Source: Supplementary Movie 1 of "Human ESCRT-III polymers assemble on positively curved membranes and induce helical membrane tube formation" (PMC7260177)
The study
The authors use purified human core ESCRT-III proteins (CHMP4B, CHMP2A, CHMP2B, CHMP3) and model membranes to ask how membrane shape affects ESCRT-III assembly and how the assemblies affect membranes. Methods include high-speed AFM, cryo-electron microscopy and nanotube pulling from giant vesicles. No cells are filmed.

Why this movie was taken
It is the basic view of CHMP4B alone, without other ESCRT-III proteins, on a flat supported lipid bilayer (60% DOPC, 30% DOPS, 10% PI(4,5)P2) on mica. CHMP4B is a C-terminally truncated version, added at 2 µM. One assembly, already formed on the bilayer, is imaged by high-speed AFM in buffer. There is no fluorescent marker: the orange scale shows surface topography, brighter being higher. Single panel; scale bar 50 nm. The printed clock runs from 0 to 125 s over 26 frames, about 5 s apart, although the legend gives the imaging rate as 1 frame/s. The paper does not identify the bright spot at the edge of the assembly.

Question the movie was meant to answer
What does a CHMP4B assembly on a flat membrane look like at the nanometre scale, and does its topography change or stay the same during imaging?

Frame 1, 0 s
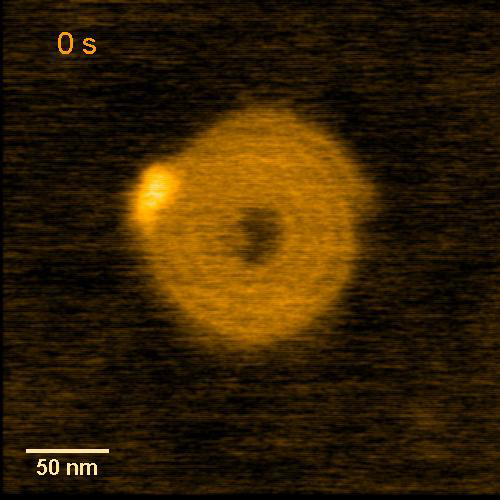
CHMP4B, the main filament-forming subunit of human ESCRT-III, has already polymerised here into a ring-like patch on a flat bilayer. In cells, ESCRT-III subunits stay soluble and autoinhibited until recruited. They then assemble on membranes, often at narrow necks, and help cut them, while the ATPase VPS4 remodels and recycles the polymer. This experiment strips that down: the C-terminal truncation probably relieves autoinhibition, as removing the same region does in the yeast homologue Snf7 (PMC4720517), the negatively charged DOPS and PI(4,5)P2 attract the protein's basic surface, and neither partner subunits nor VPS4 are listed. The mica support also limits how far the membrane can bend, so the movie tests what CHMP4B alone builds on a flat surface and whether it keeps reorganising.

The assembly is roughly 130 by 145 nm, with a fairly even height across a broad protein band about 50 nm wide. That is too wide for a single filament, so it probably contains several closely packed turns, as in the spirals known for Snf7 (PMC9023468). Faint concentric texture hints at this, but individual strands are not resolved. The band surrounds an off-round, lower centre about 30 nm across, apparently with little or no polymer. A taller, unidentified body sits at the outer edge; it could be aggregated protein or a lipid particle. One frame cannot show whether the assembly is stable.

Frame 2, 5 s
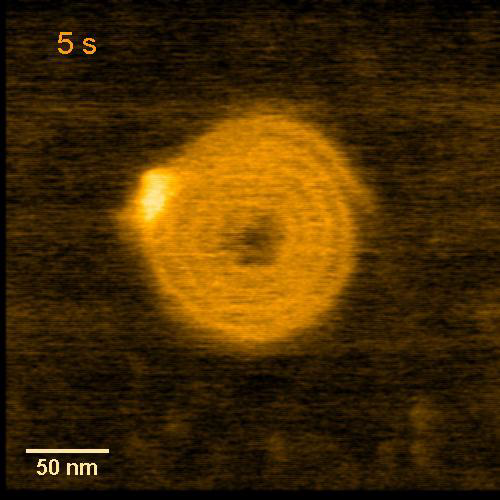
The CHMP4B polymer holds its overall architecture over these five seconds, with no clear growth, shrinkage or opening of the ring. Its curved internal ridges now stand out better, especially along the side opposite the tall body, where several run parallel to the outer rim. This strengthens the earlier inference that the broad band is many closely packed filament turns, although the ridges cannot be traced far enough to tell a continuous spiral from nested rings. Near that side, a short strip diverges from the rim where a small bulge was already present; it could be a loose outer turn or a filament end.

The bilayer around the assembly brightens too, so the brighter polymer is not evidence of added protein or height. The low centre has a more ragged border, but one such difference could be scan noise as easily as mobile inner strands. The tall body stays attached at the edge. Strong lateral contacts and membrane binding probably hold the turns in place, but five seconds is too short to establish long-term stability.

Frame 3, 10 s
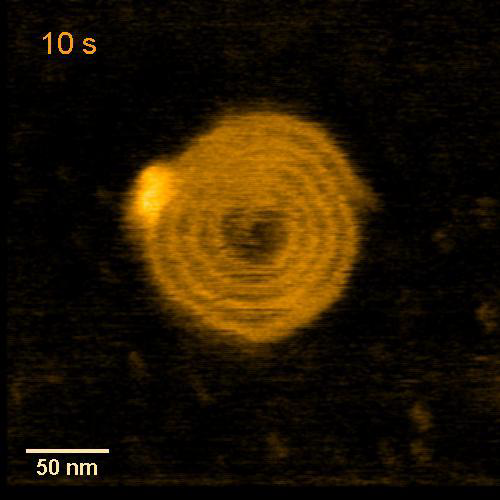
CHMP4B now shows the internal build of the patch: separate curved ridges, with shallow grooves between them, follow the rim around much of the assembly. This strongly supports a multi-turn polymer. The ridges repeat about every 12 nm, mostly 11-14 nm. Single ESCRT-III strands are much narrower, about 4 nm for yeast Vps60 (PMC10538557), but the repeat includes the groove as well as the polymer. Each turn could therefore be one widely spaced strand or two or more side by side. Ridges remain unresolved in the sector beside the tall body and above the centre, so a spiral and nested rings are both still possible.

The turns have probably not just moved apart. The outer outline has not grown, and the whole image, bilayer included, is darker, so a change in tip contact or height scaling could expose grooves that were already there. Some loosening inside a fixed rim cannot be excluded. The low centre looks clearer and only slightly wider, about 32 nm, and faint material within it could be an inner turn. The diverging strip persists at the same place on the rim, so it is a real part of the structure.

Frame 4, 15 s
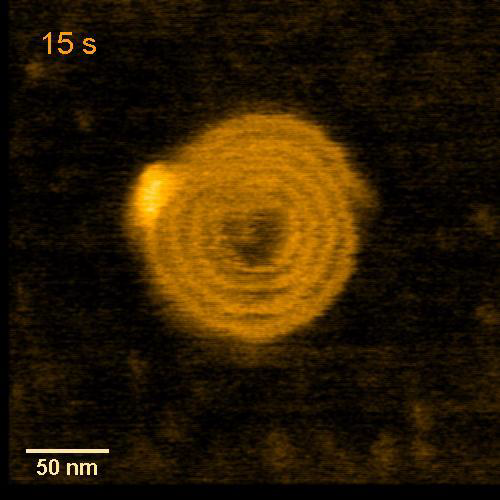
CHMP4B keeps the same multi-turn architecture, with no measurable gain or loss at its outer edge. Curved ridges now also show in the sector above the centre, where the surface looked smooth at 10 s, so the turns probably continue around most of the ring. Grooves on the opposite, lower-left flank have meanwhile become fainter. Because detail appears in one sector as it fades in another within a fixed rim, this is more likely uneven tip tracking or small filament movements than new assembly.

The innermost polymer is harder to judge. The low centre looks more wedge-shaped, and faint material still lies inside it, which could be a poorly anchored inner turn or filament end with fewer lateral neighbours to hold it. Its border has varied between frames without a consistent direction, so this is not evidence of inward growth. The tall body and the diverging strip both stay attached.

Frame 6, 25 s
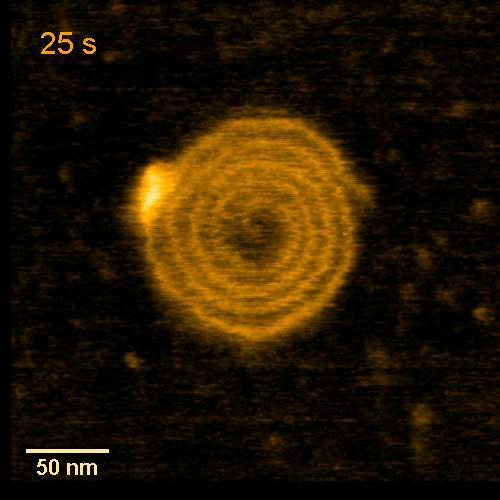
CHMP4B is wound into a spiral. At 25 s its ridges can be followed around almost the whole assembly, and following one ridge through a full circuit brings it out one ridge spacing, about 11-13 nm, farther from the centre. Nested closed rings would bring it back to where it began, and two intertwined filaments would step out by two spacings, so this is one continuous coil of about four and a half turns. The short stretch beside the tall body is the least certain, but ridges line up on either side of it.

Both ends of the coil can be placed. The outermost turn runs over the upper rim and leaves it as the diverging strip, so that strip is probably the free outer end. The faint curl in the low centre continues the innermost turn toward the tall body, so it is probably the inner end. Filament ends have a neighbour on one side at most, which may leave them more mobile than the packed turns.

The polymer has probably not loosened to open its grooves: the outline has not expanded, and ridges sharpen everywhere as the edge becomes crisper, as better tip contact would produce. The ridge spacing is unchanged, and the tall body stays attached.

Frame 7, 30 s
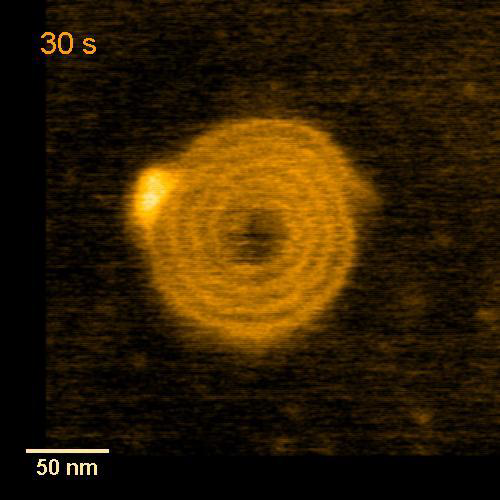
The CHMP4B spiral keeps its turns, but the grooves that were sharp at 25 s are shallow again, most clearly in the sector above the centre, where the surface looks nearly smooth. Ridges persist on both flanks at about the same 12 nm spacing and still step outward by one spacing per circuit, so the turns have probably not fused or taken up new filaments. Their visibility has now risen and fallen within a nearly constant outline, and the rim and outer end have blurred as well, which favours changing tip contact over cycles of loosening and packing.

The lower rim, which forms a blunt corner, lies about 2-3 nm farther out. A flexing outer turn could do this, but with the edge this blurred, it does not establish growth. The low centre keeps its size, about 33 nm, although its border looks sharper. The inner curl is hard to make out in this frame, where streaks along the scan lines cross the centre, yet the side toward the tall body remains shallower than the rest. The inner end is therefore more likely poorly probed, or moving faster than the scan, than lost. The tall body remains attached.

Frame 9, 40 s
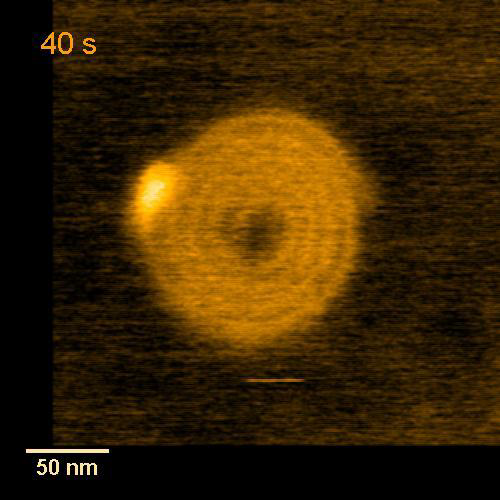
The CHMP4B spiral persists over these ten seconds although most of its grooves have faded, leaving a nearly smooth surface except on the flank opposite the tall body. The weak texture that remains still lies on the same turns as before, at about 12 nm spacing, so the filaments have not packed closer or rearranged into a sheet. The outer rim and diverging outer end have softened too, so poorer tip tracking is the simplest explanation. Fast fluctuations of the filaments about fixed positions would also blur the grooves and cannot be excluded.

The upper rim appears a few nanometres farther out, but much of that is a 2 nm shift of the whole coil and the rest is a blurred edge, so no turn has been added. The lower corner is also less distinct.

The low centre is still about 32 nm across and deepest on the side away from the tall body. The shallower zone and faint short ridge on the nearer side lie where the inner curl was at 25 s, which fits a filament end that stays there but is only partly resolved. The tall body remains attached.

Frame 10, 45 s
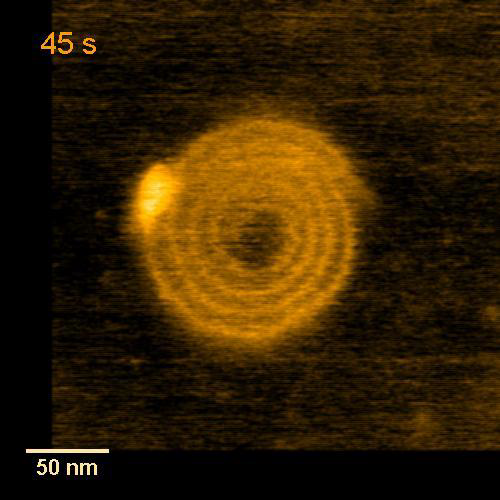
The CHMP4B spiral shows its turns distinctly again around the lower half and the flank opposite the tall body. They return on the same paths, about 12 nm apart, and still advance outward by one spacing per circuit. Filaments that had fused or repacked would be unlikely to separate into the same coil within five seconds, so the turns were there all along and only poorly probed. The upper rim sits about 3 nm farther in than at 40 s, but the inner turns shift with it by the same amount, so the whole coil has drifted in the scan and none of its turns has been lost or drawn inward.

The sector above the centre remains nearly smooth even though ridges are clear elsewhere. Because turns showed there at 15 and 25 s, uneven tracking is likely, although more mobile filaments there are possible.

The low centre is close to its earlier size, about 33 nm, with a shallower, ragged margin still on the side toward the tall body. Its recurrence at the site of the inner curl favours a real inner filament end there. The tall body and a blurred outer end remain attached.

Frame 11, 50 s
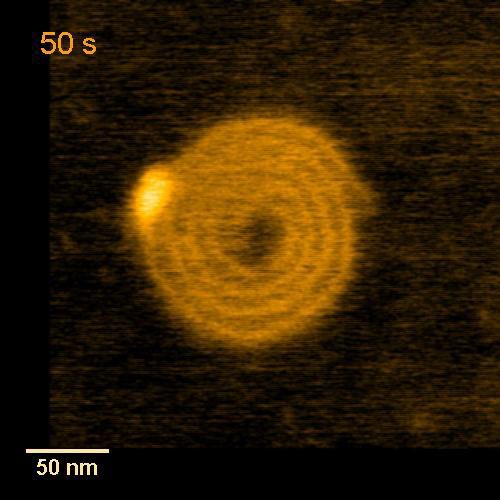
The CHMP4B spiral shows no net growth or disassembly over these five seconds: it keeps its outline and its turns keep their spacing. Without VPS4 listed, nothing is expected to extract subunits actively, and membrane binding, perhaps with contacts between neighbouring turns, probably holds the polymer in place. A balanced exchange of subunits would leave the topography unchanged, however, so a stable shape does not prove the filaments are inert.

On the flank opposite the tall body, ridges can be followed farther up toward the upper rim than at 45 s, while those along the lower half are less crisp. This again fits uneven probing of turns that were already there. The sector above the centre remains mostly smooth.

The low centre looks slightly smaller, about 30 nm, with its deepest part on the side away from the tall body and a shallow margin on the near side, where the inner end lies. A change of about 3 nm is within its frame-to-frame variation, so it does not show the inner end growing inward. The outer end and tall body persist.

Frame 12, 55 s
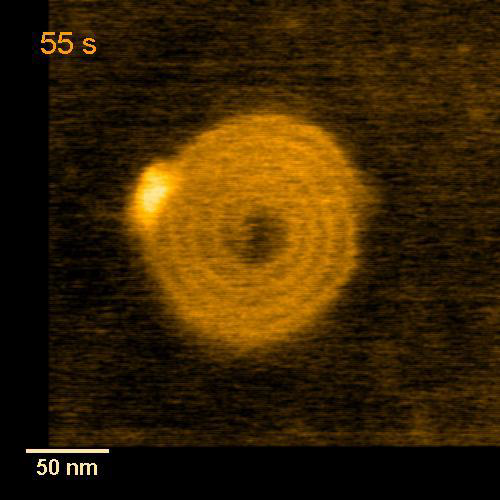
The CHMP4B spiral again shows no net growth or disassembly: its outline keeps its size, and the turns on the flank opposite the tall body keep their positions and spacing. Those along the lower-left flank have faded, and the edge there is softer and straighter, while faint arcs hint at turns near the upper rim. Detail is still shifting between sectors while the coil beneath stays the same.

The lower rim lies only 1-1.5 nm farther out than at 50 s, with a blurred edge. That is less than at 30 s and too little to show that an outer turn has flexed or gained polymer.

The low centre is about 33 nm across and keeps its shallow margin toward the tall body, consistent with the inner filament end still lying there, although it is not resolved in this frame. The tall body and the blurred outer end stay attached.

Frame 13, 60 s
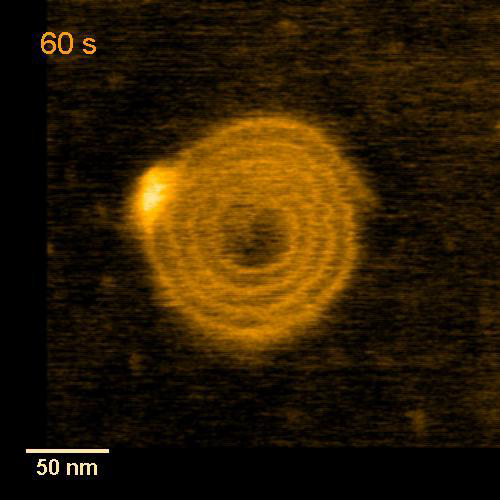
The CHMP4B spiral keeps its size, and its turns are again distinct around most of the band. They include arcs in the sector above the centre, which had looked mostly smooth since 40 s, and the left flank that had faded at 55 s. They return to the same paths, about 12 nm apart, so the filaments there had not packed into a solid sheet; they were poorly resolved.

The outer end is clearer too. The outermost turn passes over the upper rim and runs outward into the diverging strip, while the next turn inward becomes the rim below it. The coil therefore appears to end here as a short free tail that leaves its neighbour instead of lying flush against it. A short unresolved piece of bound polymer at the end could look similar. The tail has not lengthened since the start.

The innermost complete turn now borders much of the low centre distinctly. The centre itself is still about 33 nm across, so clearer grooves have sharpened its border without any loss of inner polymer. The shallow margin toward the tall body, where the inner end lies, remains.

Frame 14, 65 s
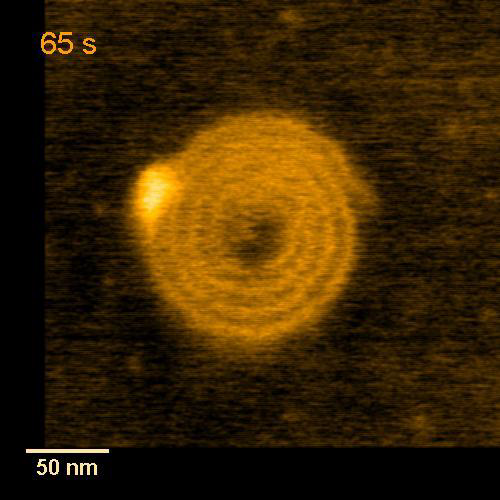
The CHMP4B spiral again shows no net growth or disassembly: it keeps its size, and turns on the flank opposite the tall body stay at about the same positions and spacing. Grooves elsewhere have become shallow, especially in the sector above the centre and along the lower-left flank. That sector has now gone from smooth to ridged and back without the outline moving, and the weak texture still follows the same coil, which fits changing tip contact better than filaments repeatedly packing and separating.

The low centre stays at about 33-35 nm. Its deepest part lies away from the tall body, while faint, broken material reaches in from the near side, where the innermost turn ends. A filament end that flexes or detaches briefly could look broken in this way, as could incomplete probing of a narrow hollow.

The outer end remains at the same place on the rim without visibly lengthening. It is neither peeling farther nor adding detectable polymer.

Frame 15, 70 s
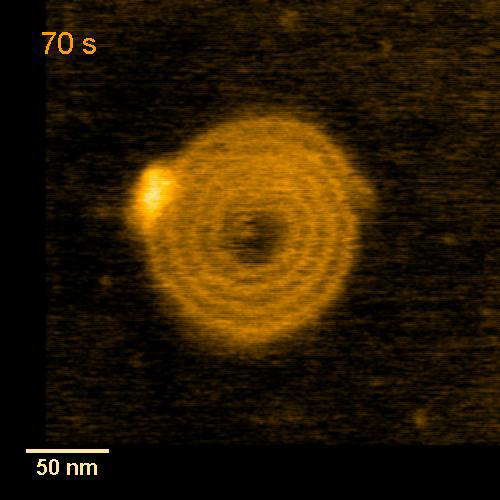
The CHMP4B spiral still shows no net growth or disassembly. It keeps its size, and the turns along the lower-left flank, shallow at 65 s, are distinct again at their former spacing and join smoothly with those under the centre. This recovery in place again shows that the turns persisted and were only poorly probed. The sector above the centre stays mostly smooth, although short grooves near the upper rim hint that separate outer turns continue there.

The low centre looks more evenly bordered but is still about 34 nm across, so inner polymer need not have been lost. Broken streaks remain on the side toward the tall body. They follow the scan lines and trace no turn by themselves, but they recur where the innermost turn curls inward, so they are probably the inner filament end caught imperfectly in successive scan lines. The outer end is blunter, without clear lengthening or detachment.

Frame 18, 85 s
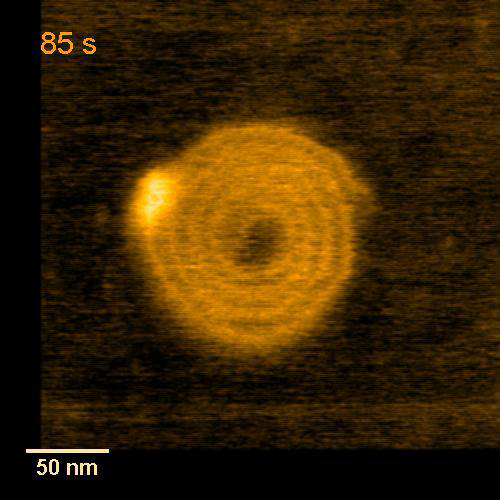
The CHMP4B spiral shows no net growth or disassembly over these fifteen seconds. Its turns stay separate around most of the band until 80 s, when arcs also show in the sector above the centre. By 85 s they have faded almost everywhere except the flank opposite the tall body, where they keep about the same spacing. The bilayer brightens as the grooves fade, so changed tip contact or height scaling explains this better than filaments merging or new protein filling the gaps. The upper rim moves in and the lower rim out by similar amounts because the whole coil, inner turns included, has shifted 3-4 nm in the scan; its size is unchanged.

The low centre narrows modestly, from about 33 to 29 nm, mainly because its margin toward the tall body looks filled in. Inner polymer near the filament end could have settled there, but the centre was this size at the start and grooves have become shallower everywhere, so inward growth is not shown. The outer end stays attached at the same place, with no clear sign of peeling farther.

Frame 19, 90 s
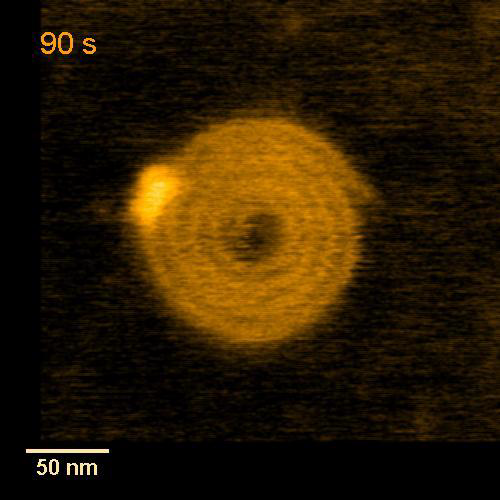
The CHMP4B spiral shows no net growth or disassembly, but its turns are now hard to separate even on the flank opposite the tall body, where they have been most consistently visible. Only faint arcs remain there and below the centre. The coil has not dissolved, because this weak texture still matches the positions of the turns. The rim on that flank sits about 2 nm farther out but is streaked along the scan lines, so poor tip tracking explains the lost detail more simply than filaments fusing or a new outer turn. Brief fluctuations of the filaments remain possible.

The low centre, about 30 nm across, has regained its shallow zone toward the tall body, with a faint, broken ridge between that zone and the deepest part. The apparent filling at 85 s was therefore not lasting inward growth. The ridge lies where the innermost turn curls in, so it is probably the inner filament end, shifting or only partly caught by the scan. The tall body now looks lower and blunter, which may mean that the probing itself has changed. The outer end persists.

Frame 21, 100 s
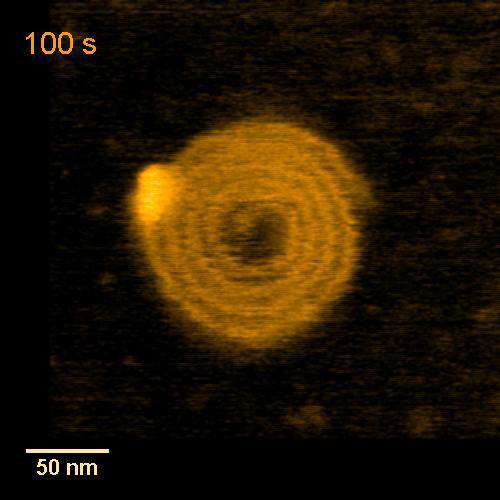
The CHMP4B spiral again shows no net growth or disassembly. The turns that were nearly lost at 90 s return first on the flank opposite the tall body and below the centre, and by 100 s they can be followed around most of the band, including arcs just above the centre. They reappear on their former paths, about 12 nm apart, within an almost unchanged outline, so the filaments had stayed separate and only been poorly probed. Only the outer part of the upper sector stays smooth.

The low centre measures about 31 nm at 95 s and 35 nm at 100 s, as the grooves deepen. That pairing favours better tip access over loss of inner polymer. Below the centre, a short innermost ridge stands apart from its neighbour; it is probably the inner edge of the innermost turn, briefly better resolved. The curl at the inner end remains on the side toward the tall body.

The outer end juts out more clearly at 95 s, then blurs again at the same place, so it is not progressively peeling away.

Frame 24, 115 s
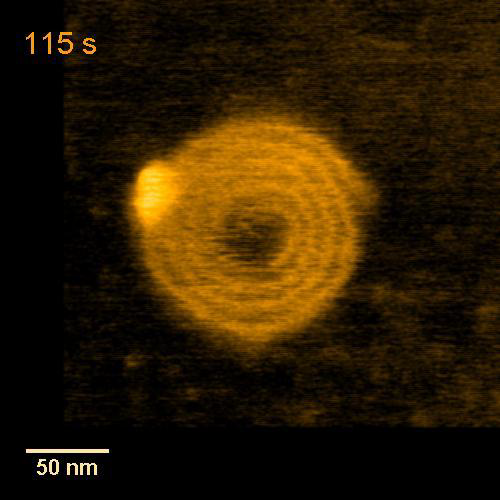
The CHMP4B spiral again shows no net growth or disassembly over these fifteen seconds: it keeps its size and its turns stay about 12 nm apart. The upper sector is smooth at 105 s, but by 115 s the turns on the flank opposite the tall body can be followed up toward the upper rim, including part of the outer zone that was unresolved at 100 s. Ridges toward the tall body fade meanwhile, so visibility is again shifting between sectors while the polymer stays in place.

The low centre changes more than before. It reaches about 38-40 nm at 110-115 s, against roughly 32 nm on average up to 95 s, because the margin toward the tall body has become lower. A short knob of the inner curl still shows at 105 s and then fades. The inner filament end may have loosened, moved or lost subunits. The tall body has also kept its blunter profile and the lower-left rim now sits 2-3 nm farther in, without a matching shift of the turns inside it, so changed probing could account for part or all of this.

The outer end stands out most clearly at 110 s, with the outermost turn leading into it, then becomes blunter. It shows no further peeling.

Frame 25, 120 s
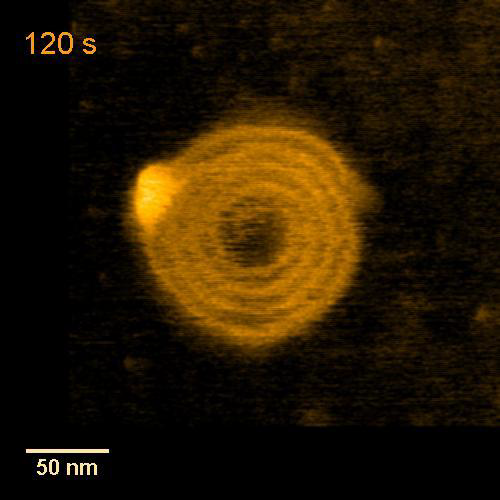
The CHMP4B spiral again shows no net growth or disassembly, and its outermost turns are now resolved in the upper sector: a narrow ridge forms the rim there, with a groove separating it from the next turn inward. At 100 s that zone looked smooth and at 115 s it was only partly resolved, so the outer turns do continue across it at similar spacing. Only the zone next to the tall body stays poorly resolved. The upper rim sits about 3 nm farther in, but most of that is a shift of the whole coil, inner turns included, and the edge is also crisper, so no outer turn has been lost.

The low centre is about 35 nm across, smaller than at 115 s, and looks rounder. Its margin toward the tall body remains lower than in the first 100 s, with only faint material left of the inner curl. The inner end is therefore either less firmly held than before or less well imaged. The outer end is fainter and blunter but still in place.

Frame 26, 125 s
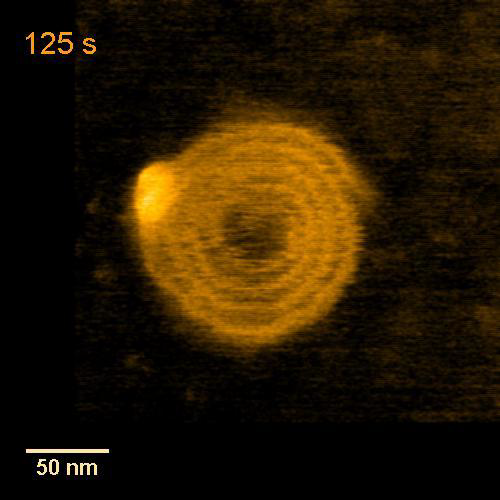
CHMP4B ends the recording as the same spiral of about four and a half turns, with no net growth or disassembly. The turns opposite the tall body keep their spacing, but their ridges and the rim are now jagged along the scan lines, so unsteady tip tracking explains the broken look better than filaments fragmenting. The outermost ridge and its groove in the upper sector persist in part, supporting real outer turns there. The low centre, about 36 nm across, is more ragged, and its inner curl is hardly visible. The outer end blends more smoothly into the rim without having lengthened or detached.

Across 125 s, CHMP4B alone therefore forms a flat, stable spiral about 130 by 140 nm. Where its turns are well resolved, their average positions stay within about 1 nm, so they neither tighten nor unwind measurably. Only the inner end may have changed, after about 105 s, and altered probing then makes that uncertain. Membrane binding, perhaps with contacts between turns, probably holds the coil. Balanced subunit exchange would be invisible here, and the mica support means that this stability does not show how the polymer would shape a free membrane.

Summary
CHMP4B polymerises on membrane without partner subunits. Its basic surface is probably drawn to DOPS and PI(4,5)P2, and truncation probably relieves autoinhibition. At 0 s a flat patch, roughly 130 by 145 nm, already surrounds a lower centre, so nucleation and growth were not filmed. Curved ridges emerge by 5-10 s, and at 25 s each can be followed to a position one ridge spacing farther out after a full circuit. The polymer is therefore a single continuous coil, a spiral of about four and a half turns some 12 nm apart, and not nested rings. Its outermost turn ends in a short strip diverging from the rim, and its innermost turn curls into the low centre. The ridges fade at 40, 65 and 90 s and return on the same paths at 45, 70 and 100 s. Even the faded frames carry the same pattern, so changing tip contact explains this better than repeated loosening and packing. Shifts of the rim by 3-4 nm between some frames are movements of the whole coil in the scan. The centre measures about 29-35 nm until 100 s and 35-40 nm from 110 s, when its margin toward the tall body becomes lower. There is no clear growth, disassembly or unwinding. Membrane binding, perhaps with contacts between turns, probably holds the coil together; balanced subunit exchange would go unseen.

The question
The movie answers most of the question. It shows what this assembly looks like: a flat, one-armed spiral with a low centre and two free ends, best resolved at 25, 60, 100 and 120 s. It also shows that the topography is essentially stable for 125 s: averaged over successive 20-25 s periods, the well-resolved turns stay within about 1 nm of their positions. Faster or smaller movements remain open, because frames are 5 s apart and tip contact varies, and the sector above the centre and beside the tall body is less well constrained. In the paper's recording of a CHMP4B spiral exposed to CHMP2B, by contrast, turns have separated by about 295 s and the coil is strongly deformed by 595 s, with a larger core. That coil was still recognisably spiral at 145 s, so 125 s of stability is short beside such remodelling. This is one preformed assembly on mica, so it cannot establish how typical the form is, or how CHMP4B would shape a free membrane. Yeast Snf7 alone also forms flat spirals on mica, averaging about 20,000 nm² (PMC9023468), against about 15,000 nm² here.

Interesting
1. The strip opposite the tall body, clearest at 60 and 110 s, continues the outermost turn and keeps its place and length, so it is very probably the spiral's free outer end. It shows no growth with protein listed at 2 µM, although whether free protein remained during imaging is not stated. Labelled CHMP4B added later could show whether this end still grows.

2. The turns lie about 12 nm apart, while a single ESCRT-III strand is near 4 nm wide in yeast Vps60 (PMC10538557). Each turn may hold more than one strand, or single strands may be widely spaced. The coil is roughly 1.1 µm long; at the 3.2 nm subunit repeat of worm Vps32 (PMC4720517), that is about 340 subunits per strand. Tip width limits resolution, so confidence in the strand number is low. Cryo-EM of the same protein on flat membrane could count the strands.

3. The shallow margin in the low centre toward the tall body is where the innermost turn curls in, and averages of three frames resolve the curl repeatedly until about 105-115 s. It then weakens and the centre widens by about 4 nm. The inner end, probably the most tightly curved part, may loosen or lose subunits. However, the tall body also looks blunter from about 90-100 s and the lower-left rim shifts without its turns, so a changed tip could produce this; confidence is low. Longer recordings with a fresh tip, and spirals without a tall body, would separate these.

